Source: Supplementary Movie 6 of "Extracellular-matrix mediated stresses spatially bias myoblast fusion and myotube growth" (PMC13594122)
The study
The authors culture primary muscle progenitors from the hindlimbs of 11-day-old chicken embryos on soft silicone gel (PDMS, 15 kPa) coated with fibronectin. They film the cells as they differentiate, and study how cell alignment, mechanical stress and the surrounding matrix relate to where myoblasts fuse into multinucleated myotubes.

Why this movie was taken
It is a close-up of a culture in differentiation medium, meant to let individual cells and their contacts be followed. No inhibitor is mentioned. Cells were transduced with a lentivirus encoding Lifeact-NeonGreen (F-actin, green) and tdTomato-Myl9 (non-muscle myosin-II light chain, magenta); expression differs from cell to cell. Nuclei are stained with Hoechst (blue). Single panel; the printed clock runs from 00:00 to 03:20 h. The frame interval is not given for this movie, but the frame count suggests about 10 min. A white arrowhead added by the authors marks a site of interest. Scale bar 100 µm.

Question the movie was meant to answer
How do the actin and myosin signals behave in neighbouring cells over time, and do any of these cells fuse?

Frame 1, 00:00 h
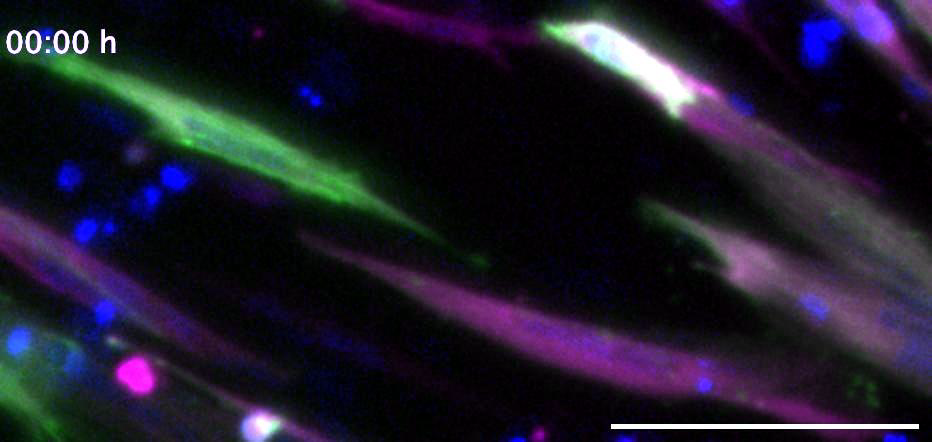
These are chick muscle progenitors in differentiation medium, the stage at which myoblasts leave the cell cycle, elongate, adhere to one another and fuse into multinucleated myotubes. In other myoblast systems, cadherins hold the partners together, actin-rich protrusions press the membranes close, and Myomaker with Myomixer drives membrane merger, while myosin-II tensions the cortex. Here Lifeact reports F-actin and tagged Myl9 reports myosin-II, but brightness also depends on how much reporter each cell took up. That unevenness is useful: if a Lifeact-rich cell fuses with a Myl9-rich one, their contents should mix, whereas cells that merely touch should keep their own signals.

The culture is already polarised, with spindle-shaped cells, some over 100 µm long, sharing one axis and tapering to thin tips. A Lifeact-dominated cell lies alongside the tapered end of a Myl9-dominated cell, with a dark gap still between them. Elsewhere, a short cell bright for both reporters abuts a longer, dimmer one across a sharp boundary, so they probably have not mixed contents, though overlap could look similar. The broad, faint Hoechst signals inside spindles fit living nuclei; the small, intense ones are probably condensed nuclei of dying cells, and the rounded Myl9-bright body may be another. One frame cannot show fusion.

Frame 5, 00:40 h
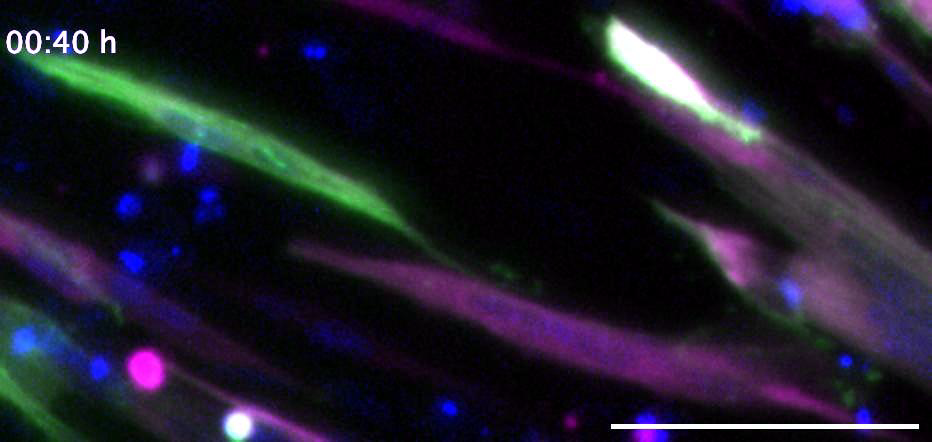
The Lifeact-dominated myoblast is probing its Myl9-dominated neighbour. Its tip broadens into a faint, ragged Lifeact fan by 00:20, probably a lamellipodium driven by branched actin. By 00:30 the fan reaches the neighbour's flank, with a Lifeact-rich spot where they meet, and by 00:40 it has narrowed to a fine process there, with Lifeact puncta just beyond it. The gap seen earlier has therefore closed, at least in projection. The neighbour gains no lasting Lifeact signal along its body, which points to contact, or overlap, without mixing.

The short double-bright cell is migrating along the longer, dimmer one, using it as a track. Its Lifeact-rich front advances by nearly 25 µm in 40 minutes while its free end follows by only about 12 µm, so the cell stretches from just under 50 to nearly 60 µm. Actin assembly at the front, outpacing release and contraction behind, would explain this. Its signal moves with it and stays confined, which strengthens the view that these two have not fused. The condensed nuclei shift independently of the spindles, as expected of loose dead material.

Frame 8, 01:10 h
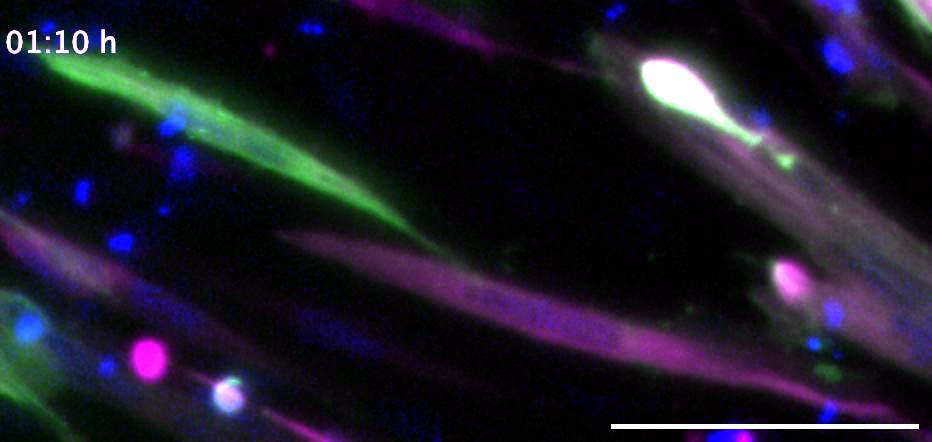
The short double-bright cell is pulling in its rear faster than its front advances. Its rear moves forward by roughly 15 to 20 µm and rounds, leaving a teardrop-shaped body with a thin leading process and a Lifeact-rich spot just beyond it. That spot may be an actin focus forming where the process meets the longer cell; in fly myoblasts such F-actin foci build at the fusion site before membranes merge (PMC4546610). Rear contraction by myosin-II would explain the rounding, though saturated signal hides any local Myl9 enrichment. The longer, dimmer cell meanwhile spreads the opposite way, past that rear, with little brightening, so the pair still looks unfused.

A small Myl9-rich cell beside them shortens its Lifeact-edged process by 01:00, then rounds up within about ten minutes, leaving a faint Lifeact-edged fringe outside its compact body. Cortical contraction with loss of adhesion is likely; division or early death remain possible, and its brightening may only reflect greater thickness.

The Lifeact-dominated myoblast keeps its tip against its Myl9-dominated neighbour. A small Lifeact spot appears at the contact at 01:00, while the puncta beyond fade. Their reporter balance stays unchanged: sustained apparent contact, but no detectable mixing.

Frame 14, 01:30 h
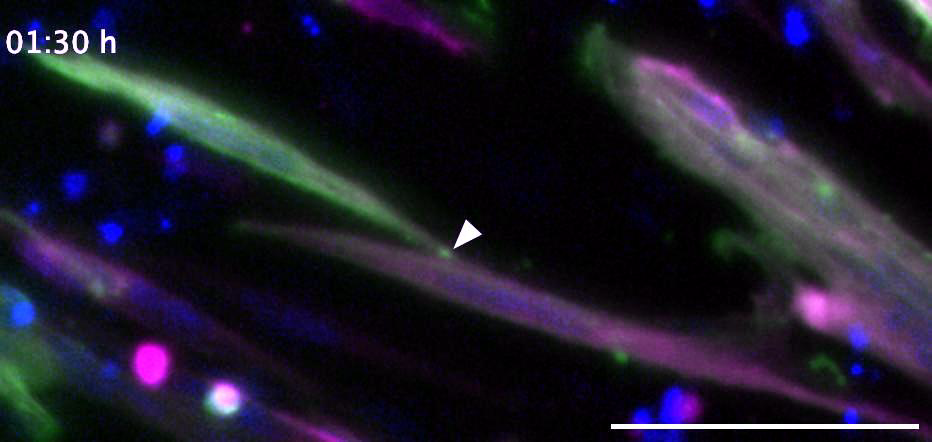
The short double-bright myoblast is fusing with the longer, dimmer cell. At 01:20, with the arrowhead at its actin-rich leading process, that process has broadened while the body dims. By 01:30 the bright body has emptied, unmasking a nucleus inside a Myl9-rich rim, as the longer cell's shaft gains both Lifeact and Myl9, each by over half since 01:10. Loss from one cell matched by gain in the other indicates a cytoplasmic opening; bleaching or death would not explain both. Most Myl9 therefore spreads about as readily as Lifeact, and the rim is probably a smaller fraction held in cortical filaments. The Lifeact-rich spot ahead of the process fits an actin focus at the fusion contact, and persists farther along the shared cell.

The Lifeact-dominated myoblast and its neighbour have also begun to mix. A small change is measurable at 01:20: the first cell loses some of its Lifeact dominance near the contact as its Myl9 rises. By 01:30 the shift is clear in both, reaching the neighbour's far tip, with a Lifeact punctum at the newly arrowed contact. The neighbour is meanwhile sliding past this contact: its tip and nucleus advance together by roughly 12 µm, so the whole cell is moving. The membrane pore is unresolved, so continued mixing is the test.

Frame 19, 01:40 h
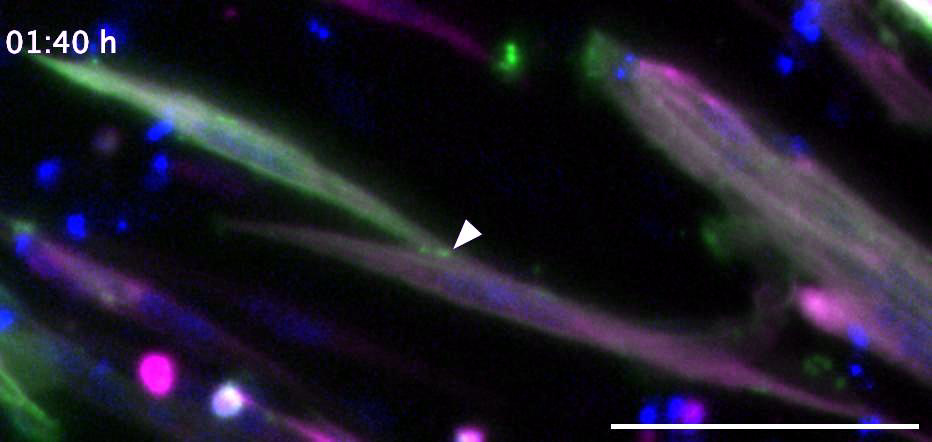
The arrowed pair passes the test set at 01:30: the two myoblasts keep exchanging reporter, so fusion is now the best reading. The once Myl9-dominated partner turns more evenly mixed from its far tip past its nucleus, while the Lifeact-dominated one gains more Myl9 and loses more of its Lifeact dominance. Roughly half the original difference is gone about 20 minutes after mixing became detectable. Their contact also widens, from a single Lifeact punctum to a short row of puncta. That row probably marks residual fusion actin or a broadening junction, though the membrane opening itself remains unresolved. Both cells keep their slender shapes, but the partner keeps sliding along the contact, bringing the two nuclei from just over 100 to about 95 µm apart.

In the earlier fused pair, the shared cytoplasm looks more uniform, with lengthwise streaks. The donor nucleus has started to travel inward, about 6 µm in ten minutes, while the cell's tip stays put. It is beginning to slip out of its Myl9-rich rim, which thins but remains bright against the edge. Nuclear transport therefore begins soon after mixing, and the rim looks attached to the cortex rather than to the nucleus.

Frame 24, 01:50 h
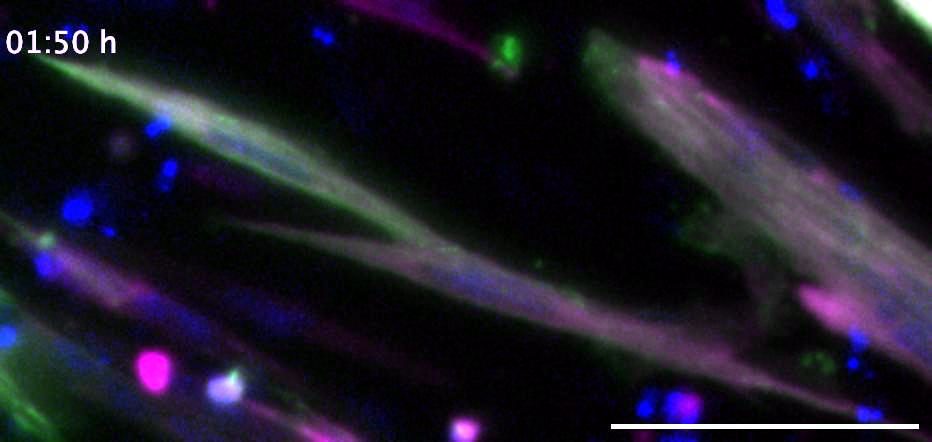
The arrowed myoblasts are turning a point contact into a shared cell body. The row of Lifeact puncta at their junction has largely gone, and the formerly Lifeact-dominated cell now runs into its partner through a broader, continuous neck with no visible dark boundary or bright actin seam. The fusion opening has probably widened while junctional actin disassembled, though overlap could still hide remaining membrane. The partner's old tip persists as a side branch, giving a Y-shaped syncytium. The two nuclei are still nearly 90 µm apart, but closer than at 01:40, because the partner's nucleus has moved on toward the junction. The Lifeact arm stays richer in Lifeact and the other arm in Myl9, so mixing is incomplete; the length and narrowness of the cell may slow it as much as filament-bound reporter does.

In the earlier fused pair, the donor nucleus moves inward by about another 8 µm, leaving the Myl9-rich edge behind near the cell's tip. A faint Lifeact-edged sheet beside the flank, already present as a loop next to the small Myl9-rich cell at 01:20, is now broader; it may belong to the pair or to a dim cell beneath. The small Myl9-rich cell that rounded earlier now looks elongated and tapered, which favours reversible contraction over early death.

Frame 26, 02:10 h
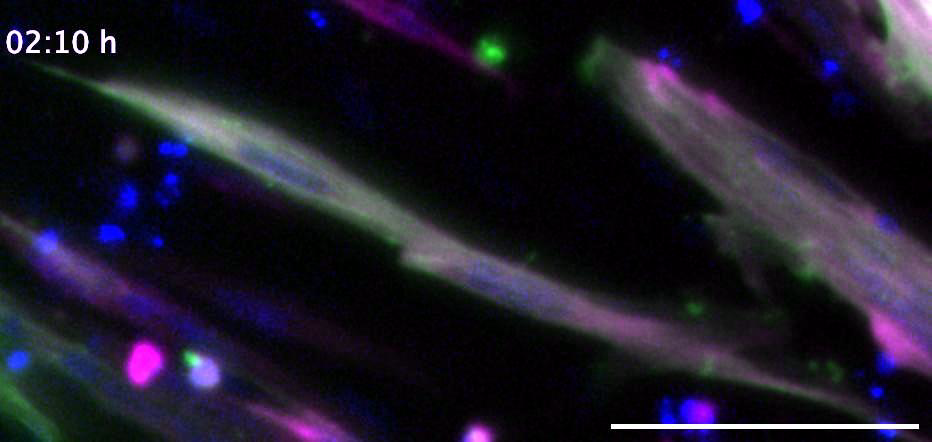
The arrowed syncytium is resolving its Y shape into a single spindle by pulling in the partner's old tip. That side branch, roughly 60 µm long at 01:50, is down to about 40 µm with a Lifeact-bright end by 02:00, and only a short, blunt stub by 02:10. Its tip probably lost adhesion to the fibronectin, and myosin-II contraction drew it back, although no local Myl9 enrichment shows this. Retraction into a smoothly continuous body supports fusion, as the neck thickens and its signal blends across. Both nuclei shift by roughly 10 µm in the same direction, staying a little over 80 µm apart, so the earlier convergence pauses while the shared body moves as a unit. Myl9 still dominates toward the far end.

In the earlier fused pair, the donor nucleus travels about 10 µm farther inward, roughly 25 µm in all since it was unmasked, while the Myl9-rich edge stays near the cell's tip. The flank sheet withdraws to a ragged remnant. The small Myl9-rich cell slides about 20 µm along this pair and flattens against it, but stays strongly Myl9-rich: contact or overlap, with no clear sign of mixing.

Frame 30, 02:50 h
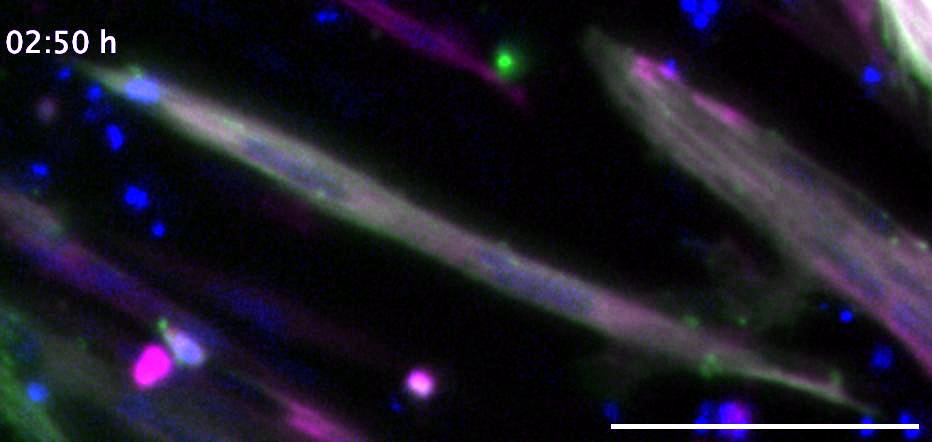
The arrowed syncytium finishes merging its two outlines into one myotube-like body. By 02:20 it has absorbed the partner's stub, and it then evens out into a smooth, nearly parallel-sided spindle with a blunter end on the formerly Lifeact-dominated side. Retraction and cortical tension would explain this. The reporters are close to even along most of the body by 02:50, with Myl9 leaning only in the far third, so exchange is nearly complete. Its two nuclei drift slightly apart, from about 84 to about 90 µm, without gathering. On the far tail a stationary cluster of Lifeact puncta appears and brightens, perhaps an adhesion or an actin-rich contact with a dim cell beneath. The intense Hoechst body at the opposite tip at 02:50 is probably condensed material that drifted on, not a third nucleus.

In the earlier fused pair, the small Myl9-rich cell at its flank thins to a Myl9-rich edge by 02:30 and no longer stands out by 02:50. It may have fused, leaving cortical Myl9 behind, but flattening or leaving the field remains possible, and the pair shows no clear gain.

The flank sheet spreads again toward the arrowed syncytium, then fades. This re-extension fits a protrusion of the pair or a dim cell beneath.

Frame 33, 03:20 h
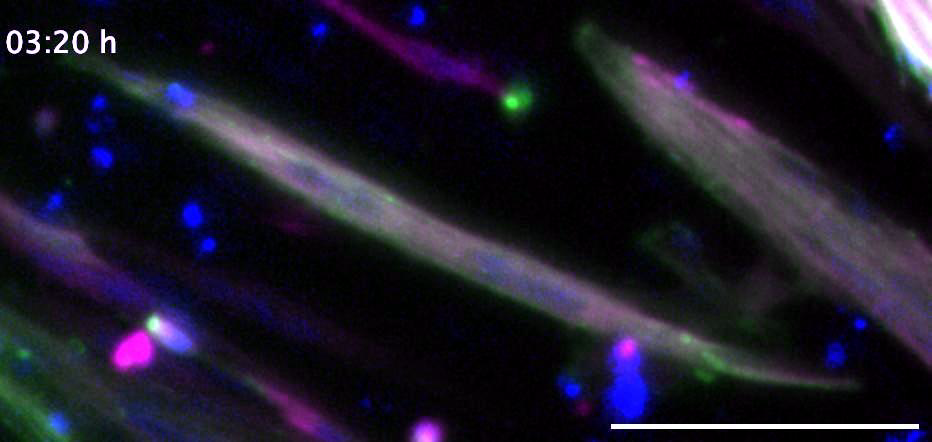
The arrowed syncytium resumes drawing its nuclei together. Their spacing falls from about 90 µm to a little over 70 µm over three successive frames, mostly because the nucleus from the formerly Lifeact-dominated partner travels inward while the other moves little. Earlier approach came from the partner sliding bodily past the contact; now a nucleus advances inside one shared cell. In fly muscle, kinesin-1 and dynein move myonuclei (PMC4270490); that may be happening here, but cytoplasm flowing inward could also carry this nucleus, since its end of the cell thins behind it. Myl9 and Lifeact are now nearly even along the body. The opposite tail shortens by roughly 14 µm by 03:00, then creeps out again by several micrometres, so the spindle is still adjusting its grip. The Lifeact-rich cluster on that tail enlarges and is brightest at 03:10, then breaks up into separate patches. It could be an adhesion or a contact with a dim underlying cell; no mixing shows there.

The earlier fused pair keeps a thin Myl9-rich edge near its tip, while the donor nucleus lies much deeper inside. The flank sheet persists as a ragged patch largely apart from the pair, favouring a separate dim cell.

Elsewhere, a dim, mixed-signal cell advances roughly 10 µm along a Myl9-rich spindle without visible mixing: contact, not fusion.

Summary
Chick myoblasts fuse by aligning, making contact, opening a cytoplasmic connection and then remodelling as one cell; differing reporter levels make the mixing visible. At 00:00 the cells already share an axis. By 00:30–00:40 a Lifeact-dominated myoblast reaches the flank of a Myl9-dominated neighbour, after sending out a ragged Lifeact fan. A short double-bright cell migrates along a longer, dimmer one, probably already a multinucleated myotube, and rounds its rear by 01:10, probably through myosin contraction. Mixing becomes detectable in both pairs at 01:20. By 01:30 the double-bright cell has emptied into its dimmer partner; the second pair needs about 20 minutes to lose half its difference and is nearly even by 02:50. In the first pair the donor nucleus starts inward at once, about 25 µm between 01:30 and 02:10. In the second, the partner slides past the contact, bringing the nuclei from just over 100 µm (01:30) to nearly 90 µm (01:50). Its junction becomes a broad neck by 01:50, the side branch is a stub at 02:10, and the cell is a smooth spindle by 02:50. Its nuclei then approach again, from about 90 to just over 70 µm by 03:20. Cytoplasm therefore mixes within minutes, shape changes over about an hour, and nuclei move during both.

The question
Yes: two pairs fuse, judged by content mixing. Neighbours kept separate signals during contact (00:40–01:10), then exchanged them: the double-bright cell emptied as its partner gained both Lifeact and Myl9 (01:10 against 01:30–01:40), and the second pair converged from 01:20. Its continuous body with two nuclei (02:10–03:20) makes mere overlap unlikely. Lifeact marks protrusions, a bright spot and leading process at the first contact (01:10–01:20), and a punctum, then a brief row, at the second (01:30–01:40), largely gone by 01:50. The first pair's spot precedes visible mixing; in the second, only fainter spots (00:30, 01:00) do. Myl9 spreads about as quickly as Lifeact, apart from a bright edge in the first pair, without visible enrichment at the second contact. The movie answers clearly for fusion, but only partly for actin and myosin: expression is uneven, the brightest cell saturates, and neither membrane opening nor force is resolved. Whether the small Myl9-rich cell beside the first pair also fuses stays open.

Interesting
First, the second pair stays in apparent contact for about 40–50 minutes before mixing, while other touching cells never visibly mix. Contact may be insufficient until adhesion or fusogens mature. I am moderately confident of the delay, less of its cause; faster three-dimensional imaging with membrane and Myomaker reporters, plus timed fusogen inhibition, would test it.

Second, a Myl9-rich edge persists in the earlier fused pair to 03:20, almost two hours after mixing began, even though the donor nucleus leaves it. Donor cortical myosin may remain in stable filaments, leaving the new cell mechanically patchy. However, the longer cell's end was already Myl9-rich before fusion, and a thin overlying cell could look similar; confidence is low to moderate. Photobleaching recovery of Myl9 and a membrane marker would separate these.

Third, nuclei move differently in the two pairs. The donor nucleus travels inward within ten minutes of being unmasked, while the second pair's nuclei first approach as the partner slides, pause during branch retraction, then approach inside one cell. Shape and nuclear position may therefore be controlled separately, and entry into a large, established cell may speed transport. With one example of each, this is tentative. Blebbistatin added after mixing should slow retraction if myosin drives it; disrupting dynein or microtubules should block nuclear travel.

